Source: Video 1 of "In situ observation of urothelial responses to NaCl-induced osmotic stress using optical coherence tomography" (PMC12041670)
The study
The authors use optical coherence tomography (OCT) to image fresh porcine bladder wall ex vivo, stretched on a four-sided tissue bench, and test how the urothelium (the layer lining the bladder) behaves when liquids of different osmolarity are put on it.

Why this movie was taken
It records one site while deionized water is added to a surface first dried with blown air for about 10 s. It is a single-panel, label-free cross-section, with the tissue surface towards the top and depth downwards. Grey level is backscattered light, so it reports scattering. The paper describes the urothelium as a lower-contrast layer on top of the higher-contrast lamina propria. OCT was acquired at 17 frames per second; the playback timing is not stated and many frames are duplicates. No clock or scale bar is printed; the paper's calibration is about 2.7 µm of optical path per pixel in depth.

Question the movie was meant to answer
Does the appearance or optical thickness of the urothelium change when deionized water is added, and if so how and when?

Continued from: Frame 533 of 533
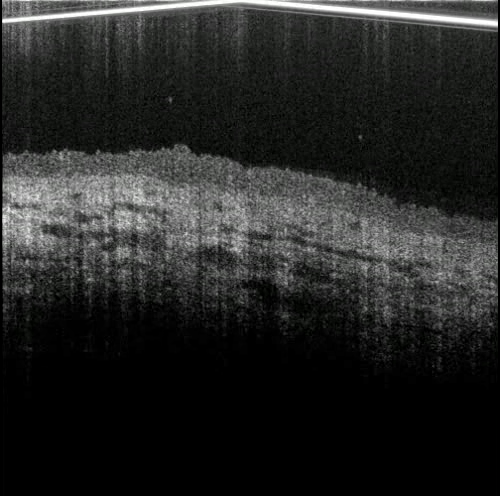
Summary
The urothelium separates bladder contents from the lamina propria, and in other work its umbrella cells provide the main apical barrier. Urothelial cells also carry aquaporins, and fresh porcine urothelium has been reported to absorb water (PMC8363479). Deionized water should therefore draw water into the cells, at a rate limited by that barrier.

Only frame numbers can be given, because playback timing is unstated. In frame 1 the lining is thin, smooth and facing air. Water reaches it around frame 11. Until about frame 20 the wall itself is pushed down by tens of micrometres and rebounds, as shown once the water's optical path is allowed for; dark breaks and ghosts come from moving water. From then on, shifts of the whole wall are mostly optical path changing with pool depth. The lining measurably thickens by frame 57, apparently keeps thickening through more inflow (about frames 126–140), and goes on to the end at a falling rate. Its outer face turns finely rough as it is wetted, and mostly reaches its final roughness by about frame 90. Faint outer bands on the flank (about frames 90–130 and again after 445) are ghosts of the lining, because their offset follows the water reflection. The lining remains continuous, with no clear shedding or rupture. Slow osmotic swelling is the likeliest explanation, with rehydration after drying possibly contributing.

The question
Largely yes: urothelial appearance and optical thickness change. Taking 2.7 µm per pixel, the band over the crest grows from about 16 pixels (42 µm) when dry to 18 (49 µm) by frame 57, 20 (55 µm) by frame 125 and 24–25 (66 µm) at the end. Just beyond the crest it roughly doubles, from about 20 to 38 pixels; on the flank it grows by about 40–60%. Lamina propria features tracked independently end about 7–19 pixels (19–51 µm) deeper below the surface, depending on site. Wetting alone shifts the wall but should not widen the band. The rate over the crest falls from about 2.7 to 0.7 pixels per 100 frames, so swelling slows without a full plateau everywhere. The outer edge roughens early. The lining does not become steadily more distinct from the lamina propria.

The onset is hidden by water disturbance (frames 11–23), the tissue slides sideways by about 10 pixels, the imaged plane may drift, and nothing here separates osmosis from rehydration or gives a rate in real time. The paper's other movie, also of liquid reaching the tissue, shows a different response: the lamina propria darkens under the lining, and wispy material appears outside the crest. Its liquid is not identified here, so it is not a control.

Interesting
1. The thickening seems confined to the epithelium: the distance from its lower boundary to tracked lamina propria features changes by only about 2 pixels either way. It is also uneven, greatest just beyond the crest. The urothelium may take up water while passing little to the matrix, or the matrix may drain it. Moderately sure; plane drift matters. Test with volumetric OCT, isotonic controls without drying, and a labelled-water or dye tracer.

2. The surface becomes finely knobbly at wetting, before much thickening, and later one prominence rises over the part that thickens most. Superficial cells may swell unequally or loosen at their edges; unfolding surface, mucus, or relief hidden by dry-surface glare is possible. Sure of the roughening, unsure of its cause. Test with membrane-labelled confocal imaging, uroplakin and ZO-1 staining, and return to isotonic solution.

3. Sparse specks drift through the water from about frame 22 onward, mostly from flank toward crest, so a current crosses the site. They appear too soon after the inflow to be tied to swelling, and none is seen detaching. They could still include shed cells. Low confidence. Test by collecting the fluid for cytology, uroplakin staining and viability assays, against isotonic and no-tissue controls.

